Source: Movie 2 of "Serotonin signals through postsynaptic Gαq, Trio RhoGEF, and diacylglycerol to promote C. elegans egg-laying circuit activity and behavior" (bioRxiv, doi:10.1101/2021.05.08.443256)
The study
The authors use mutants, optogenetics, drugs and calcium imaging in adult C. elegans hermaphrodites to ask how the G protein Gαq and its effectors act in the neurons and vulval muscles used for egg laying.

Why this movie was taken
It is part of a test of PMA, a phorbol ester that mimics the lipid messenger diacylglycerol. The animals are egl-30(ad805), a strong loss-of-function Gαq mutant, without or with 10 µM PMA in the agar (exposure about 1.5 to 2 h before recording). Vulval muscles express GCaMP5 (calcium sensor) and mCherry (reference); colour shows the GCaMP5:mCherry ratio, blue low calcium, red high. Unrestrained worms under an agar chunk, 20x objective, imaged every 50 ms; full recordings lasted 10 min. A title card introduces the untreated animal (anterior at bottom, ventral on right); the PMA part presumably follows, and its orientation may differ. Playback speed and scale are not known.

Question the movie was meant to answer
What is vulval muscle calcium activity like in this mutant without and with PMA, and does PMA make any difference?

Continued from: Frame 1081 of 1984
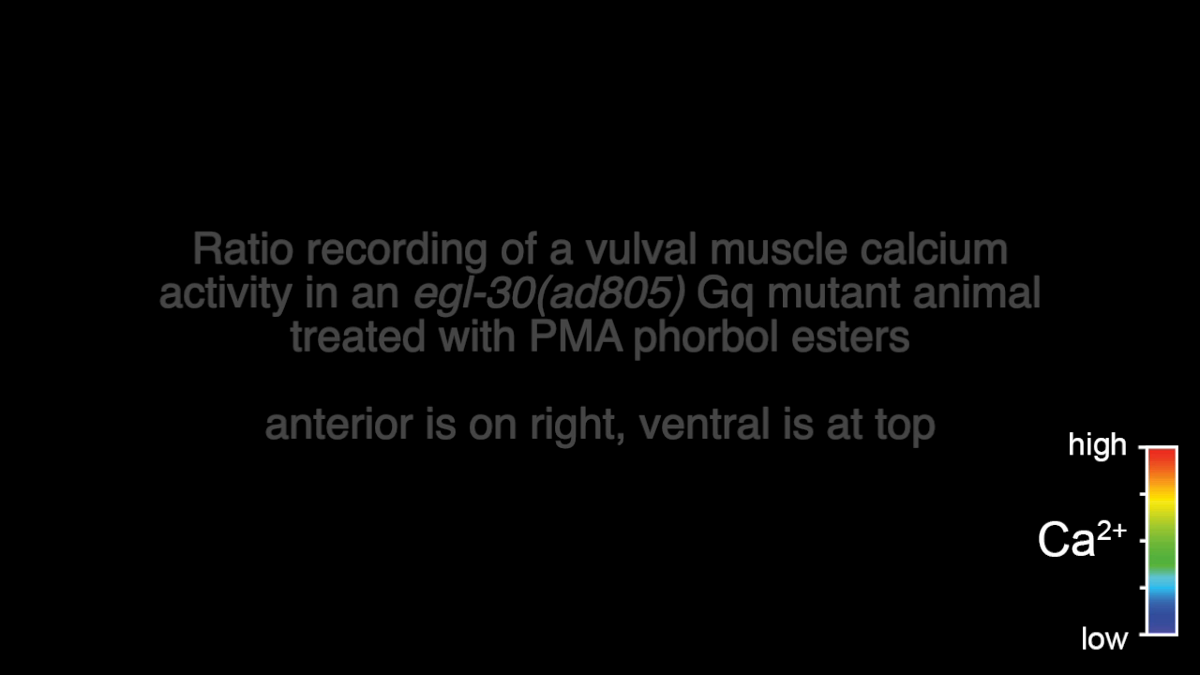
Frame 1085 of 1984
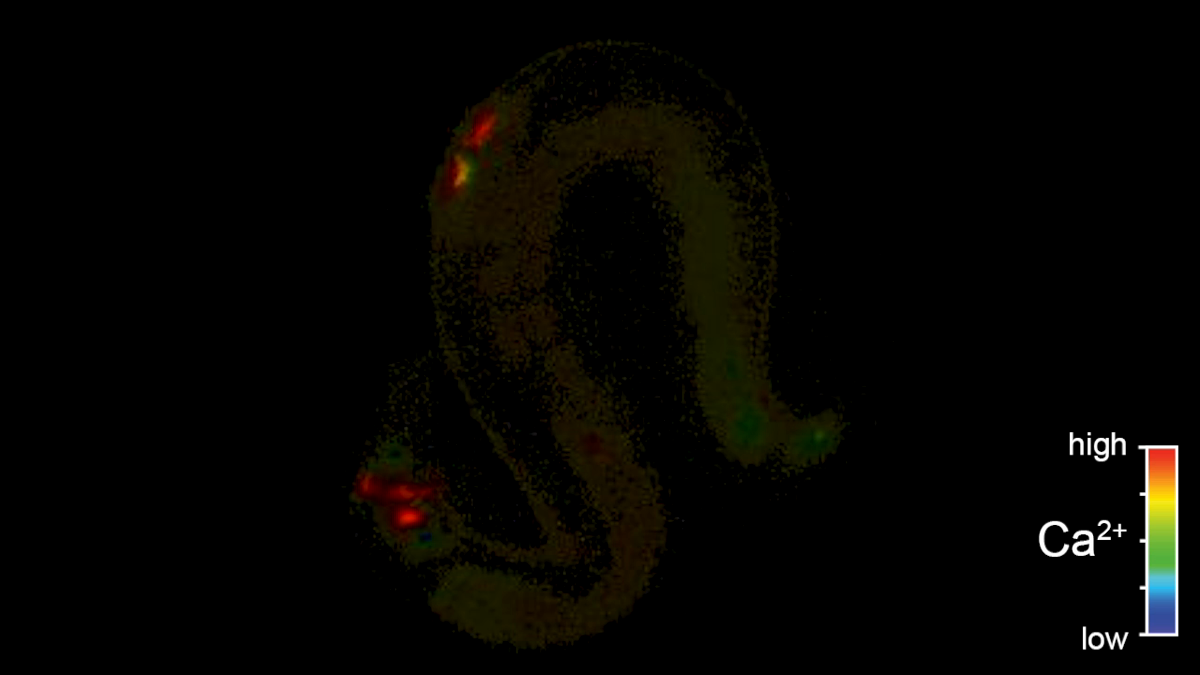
The PMA-treated mutant's vulval muscles come into view with a ratio already high: one group reads near the top of the GCaMP5:mCherry scale and the other a little lower because of a patch near the vulva. The untreated animal's muscles stayed near 0.4 of the scale, so PMA has probably bypassed enough of the Gαq defect to excite both groups. One moment cannot tell a transient at its peak from tonic elevation, and no vulval opening or egg can be made out.

The card's orientation does not fit this posture. A strong second cluster of reporter lies between two rounded spots that look like the pharyngeal bulbs, in front of where the broad gut begins, so that end is the head; the cluster is probably nerve-ring neurons that also express the reporter and is not egg-laying activity. The gut runs almost to the opposite end, which narrows into the tail. By this anatomy, the group with the lower patch is the anterior one.

The body is also thrown into deep bends, unlike the other worm's shallow curve. That fits stronger motor neuron output, as expected if DAG-like signalling boosts transmitter release, but posture is not yet movement.

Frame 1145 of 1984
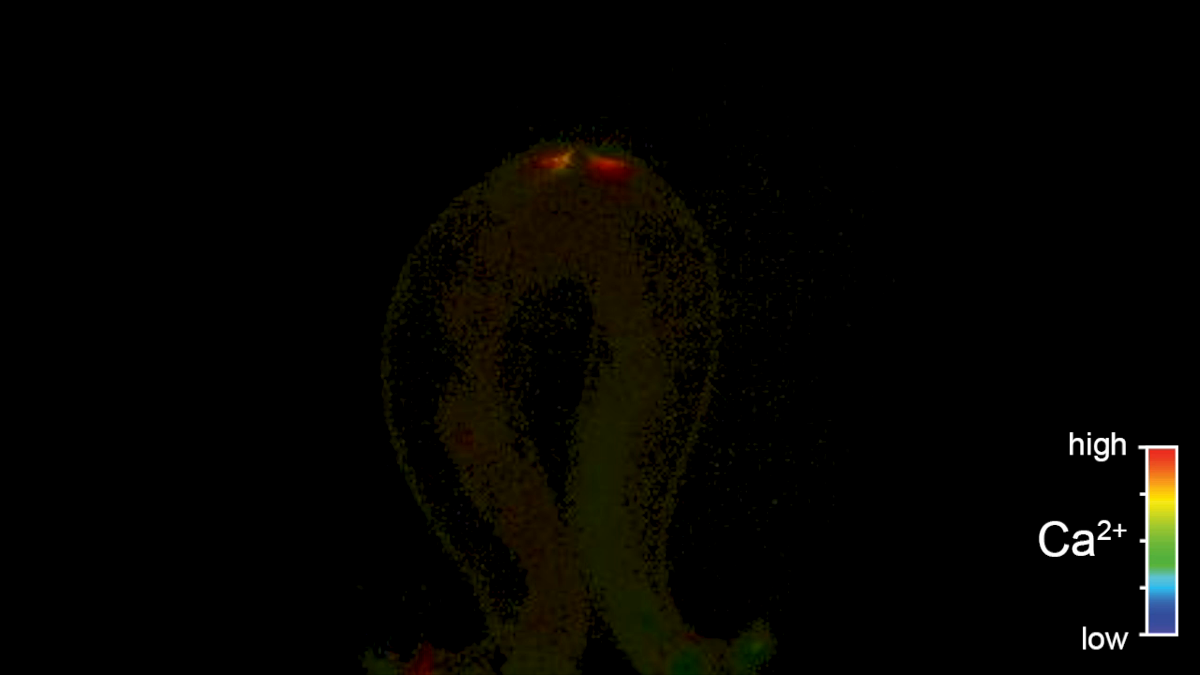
The PMA-treated mutant is moving, while its vulval muscles keep a high GCaMP5:mCherry ratio. With the head at the end bearing the pharynx, the deep bend that lay behind the vulva now lies at the vulva, so the bend has shifted headward along the body, as in backward crawling. The untreated worm showed nothing like this. PMA has probably strengthened motor neuron output, as expected of a DAG mimic, though the movie does not show which DAG target is responsible.

The vulva now sits on the outside of the bend, where the ventral body wall is lengthened, yet neither muscle group clearly changes with posture. The posterior group stays near the top of the scale, and the anterior group keeps its lower patch beside the vulva. I see no separate transient, vulval opening or egg.

Without a fall and a new rise, this could still be tonic elevation or a higher resting ratio in this individual rather than activity restored by PMA.

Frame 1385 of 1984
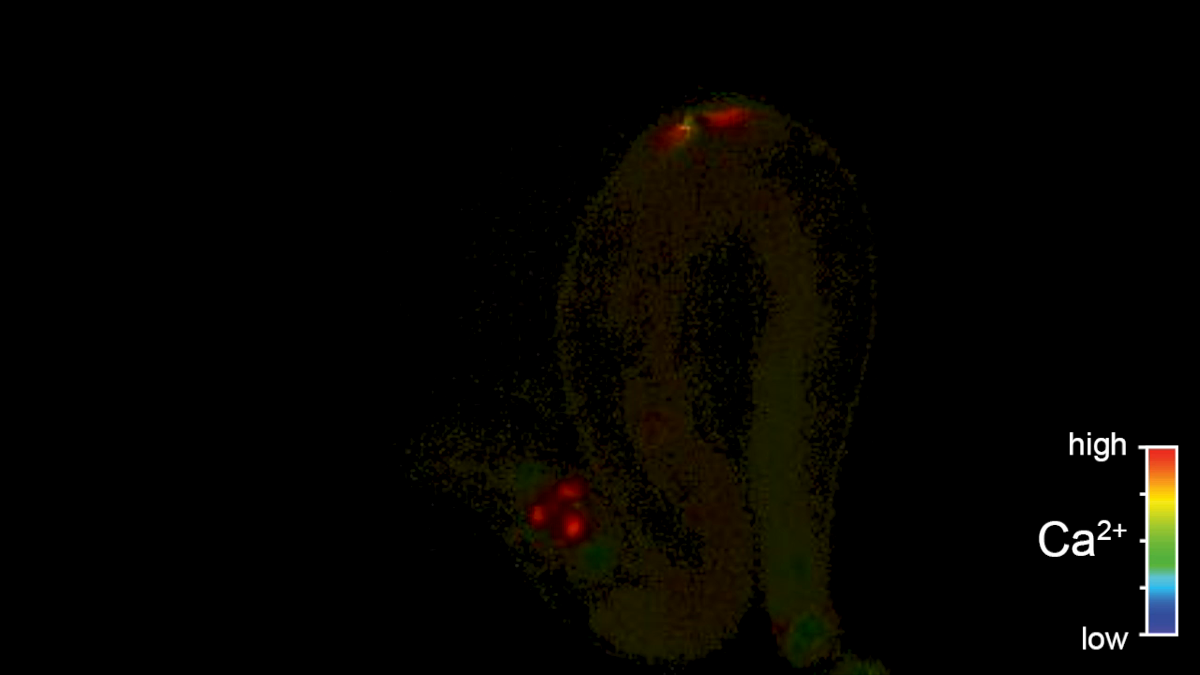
The PMA-treated mutant's vulval muscles now change calcium reversibly and in step with body bending. The worm first backs up a little, with the vulva on the stretched side of the bend and the anterior group's lower patch filling in. It then crawls forward into a deep ventral coil. As the vulva enters the coil, both groups become shorter and brighter and read near the top of the GCaMP5:mCherry scale. Deep inside it, the patch reopens and spreads: the anterior group falls to about 0.65 of the scale and the posterior one to about 0.85. When the worm backs out and the ventral side is stretched again, the ratios return to about 0.9 and 0.97. The head cluster stays high throughout, which argues against a general imaging cause.

This rise on entering a ventral bend resembles a twitch. In wild-type worms, vulval muscle transients peak as the vulva approaches a ventral bend, when VA and VB motor neurons excite vm1 and nearby body wall muscle together [PMC5142809]. PMA has probably restored that rhythmic drive, or the muscle's readiness to answer it. The fall deep in the bend shows that calcium can still be cleared, though rotation could contribute. No egg release is visible.

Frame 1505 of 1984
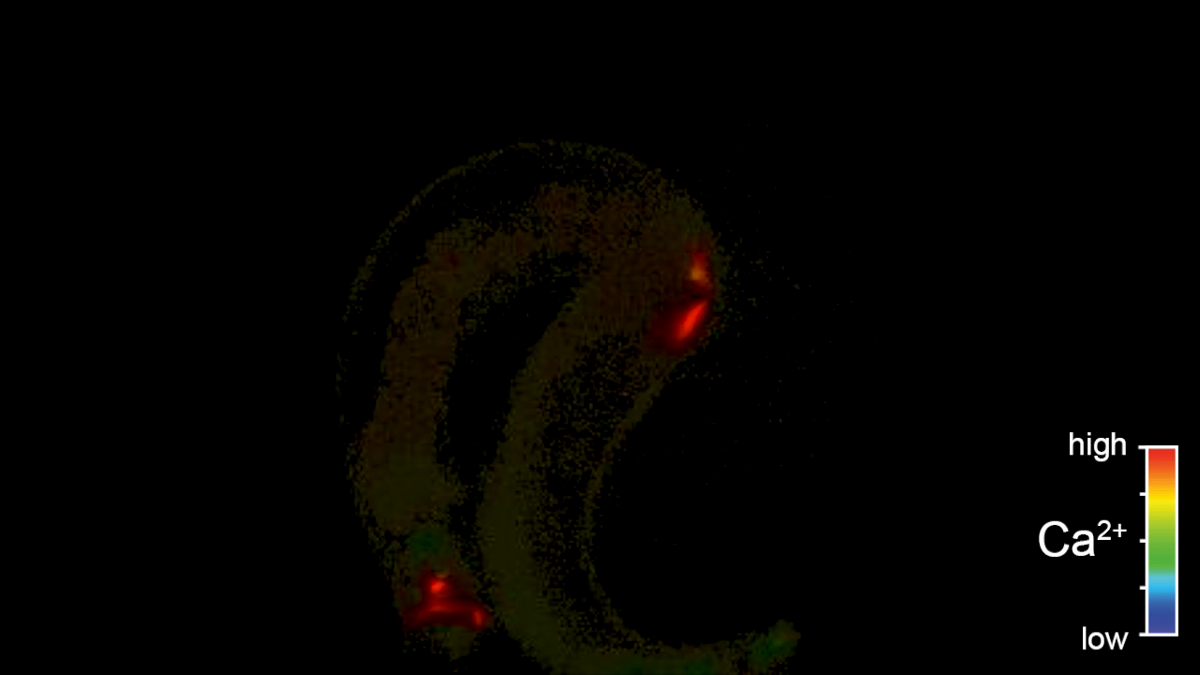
The PMA-treated mutant switches crawling direction while its vulval muscles stay in a high-ratio state. The deep bend first slips tailward past the vulva, as in forward crawling, then passes headward as the worm backs up with its tail leading away. Switching direction suggests that command and motor circuits can now drive coordinated movement, consistent with DAG-like signalling restoring transmitter release despite weak Gαq.

The posterior group stays near the top of the GCaMP5:mCherry scale. The anterior group drifts down from about 0.9 to 0.82 of the scale while the vulva lies on the stretched side, its lower patch beside the vulva enlarging slightly, then recovers to about 0.93 during backing. As the vulva nears the ventral bend forming behind it, the posterior group thickens and brightens. This may be the start of shortening, with stronger excitation arriving from the tail side, as expected if the backward-crawling wave reaches those muscles first. Rotation or focus could mimic it, and a ratio already near the top leaves little room to show a rise. No vulval opening or egg is visible.

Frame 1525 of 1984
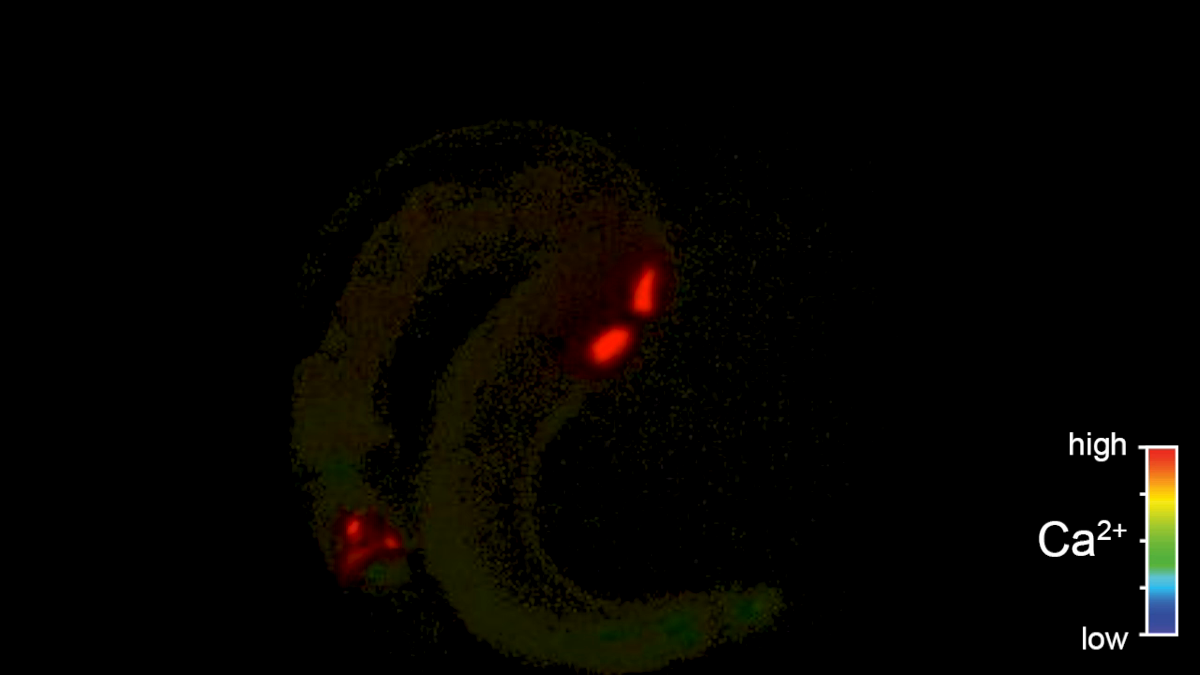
The PMA-treated mutant's vulval muscles now fire together in what looks like a strong, coordinated calcium transient, the egg-laying type of event never seen in the untreated worm. The posterior group builds first, thickening and brightening gradually. The anterior group keeps its lower-ratio patch until late, then abruptly fills to the top of the GCaMP5:mCherry scale and doubles its bright area, and both stay high. The head cluster does not brighten alongside them, which argues against a general focus change. The order supports excitation arriving from the tail side while the worm backs up.

The anterior muscles probably reach threshold through shared motor input, or through electrical coupling between the groups, with PMA making release or the muscles themselves more responsive. The groups look compact with a clear gap between them, which could be early vulval opening, but no egg is visible.

The rise comes as the vulva leaves the stretched side and approaches a ventral bend. That is the phase at which wild-type egg-laying transients begin [PMC5142809], so PMA appears to bring back activity that still obeys the locomotor rhythm.

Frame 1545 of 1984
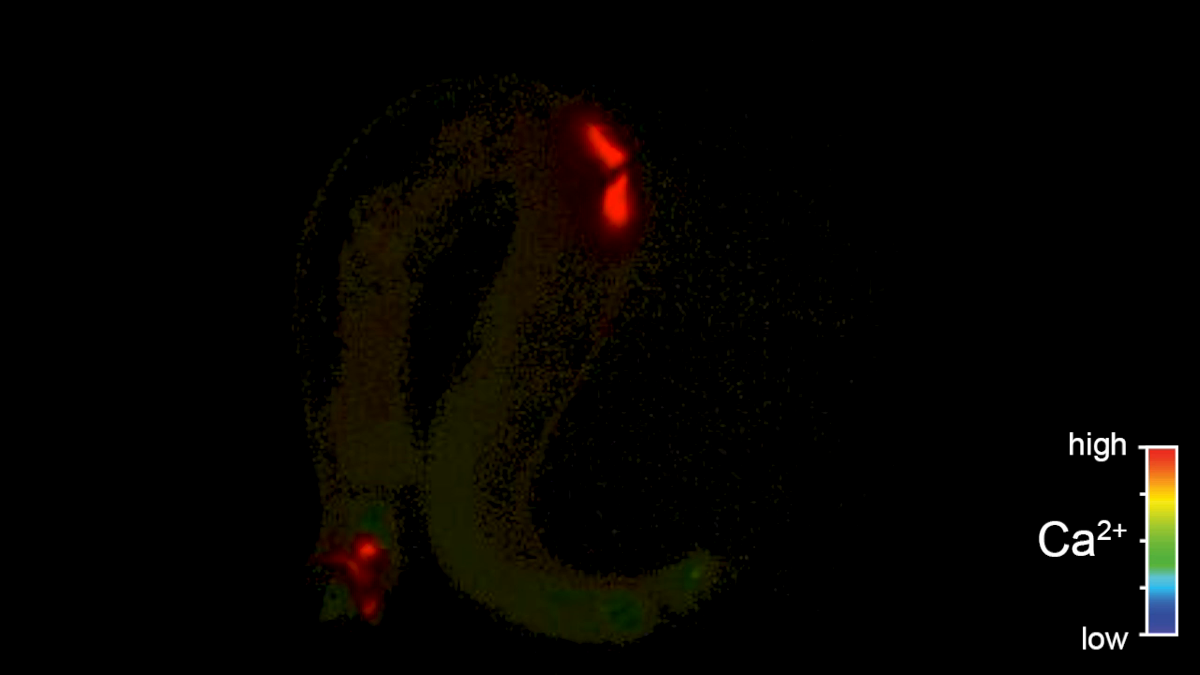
The PMA-treated mutant's vulval muscles complete a shared contraction and then relax. Both groups shorten into rounded masses and draw apart, their centres moving about a quarter farther from each other, then lengthen until their tips almost meet again. This supports reading the gap as vulval opening, since muscles anchored beside the vulva would pull its lips apart as they shorten. No egg can be made out, although eggs carry no reporter, so I would call this a probable opening rather than egg laying.

Relaxation should follow calcium clearance, yet both groups still read at the top of the GCaMP5:mCherry scale. The display is saturated, and the sensor may also lag behind the muscle.

The muscles lengthen mostly before the worm surges forward and the vulva moves back toward the stretched crest of the bend. Posture alone therefore does not explain the lengthening. The same motor circuits may be ending the contraction and switching the worm from backing to forward crawling, but one event cannot establish that link.

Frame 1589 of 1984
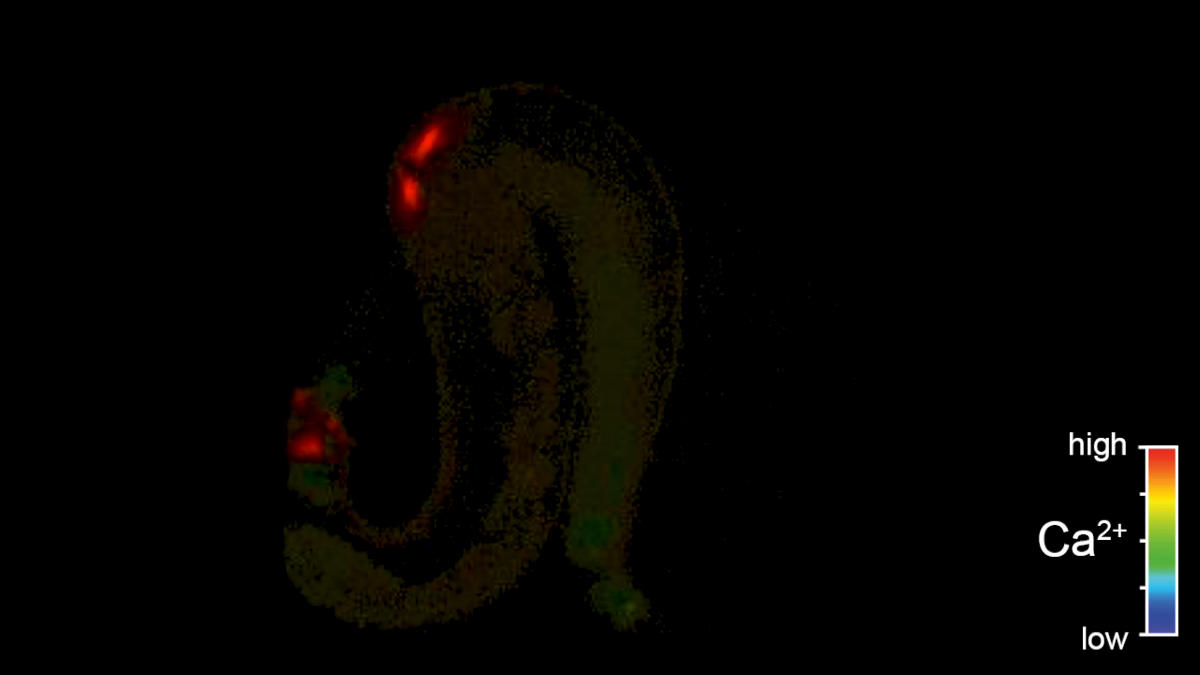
The PMA-treated mutant's vulval muscles stay relaxed after the probable opening while the worm crawls steadily forward. The vulva passes around the bend toward its head side, the tail is drawn in behind, and the head leads away and curls ventrally, so forward drive appears to spread through the whole body. The untreated worm showed no such locomotion.

Both muscle groups become slimmer, and their bright area shrinks by roughly half, slightly more in the anterior group. They keep only a narrow gap, and no second shared contraction or egg appears. The dimming may reflect GCaMP5 signal falling as calcium is pumped out, but the ratio still reads near the top of the scale, so a change in focus or rotation is also possible.

The vulva remains on the stretched side of the bend, which helps lengthen the muscles. A high ratio without renewed shortening suggests either that calcium is still returning from the large transient or that PMA has raised the muscles' baseline or excitability, while contraction requires a timed input. The anterior group's lower-ratio patch has not returned, so recovery may be incomplete.

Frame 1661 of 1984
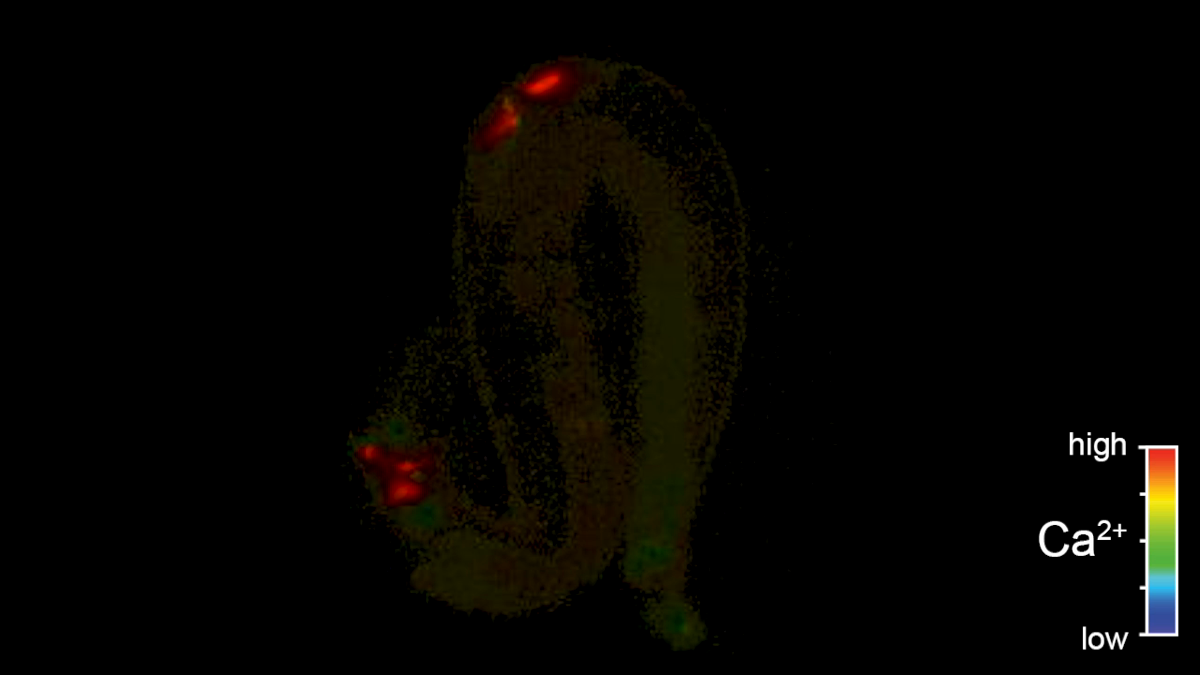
The PMA-treated mutant's anterior vulval muscles begin to recover from the shared contraction. The anterior group dims steadily, then a small lower-ratio patch reappears at its end nearest the vulva and persists. The posterior group keeps a bright core for longer, and the head cluster stays high, which argues against a general loss of focus. The anterior muscles were the last to fill and now seem to be the first to clear calcium, so they were probably less strongly excited. Rotation could still expose or hide the patch.

The vulva first stays well to the head side of the bend as forward crawling ends, then returns toward its crest, marking a switch to backing. The dimming starts before this switch, so the change of direction does not obviously trigger it, and no second shared contraction or egg is visible. PMA therefore does not lock the egg-laying muscles in contraction, although most of their ratio remains high. This fits discrete, timed excitation even though the drug signal persists.

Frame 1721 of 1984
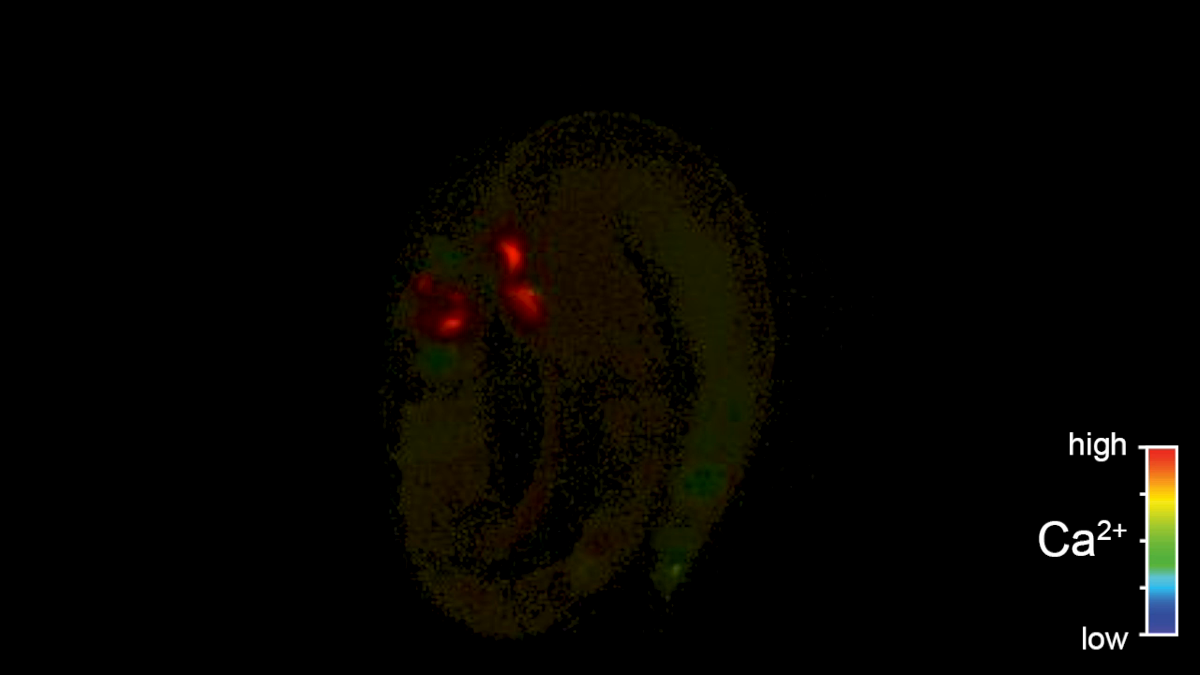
The PMA-treated mutant's anterior vulval muscles seem to be excited again as forward crawling carries the vulva into a ventral bend. The worm first finishes a short backward movement while both groups stay long and slim, and the anterior group keeps its lower-ratio patch. It then crawls forward quickly: the head advances and curls ventrally, and the vulva moves from the stretched crest toward the inside of the coil. Only then does the patch shrink and almost fill, as the anterior group becomes shorter and brighter. The posterior group was already near the top of the GCaMP5:mCherry scale and shows no clear further rise.

This repeats the rise seen when the worm last crawled into a ventral coil. It supports phase-linked excitation, probably from ventral cord motor neurons that drive the bend itself, with release or muscle responsiveness strengthened by PMA, although bending could also compact the muscles and rotation could hide the patch. The groups' tips stay close, with no sign of vulval opening or an egg, so this looks like a twitch and much weaker than the shared contraction.

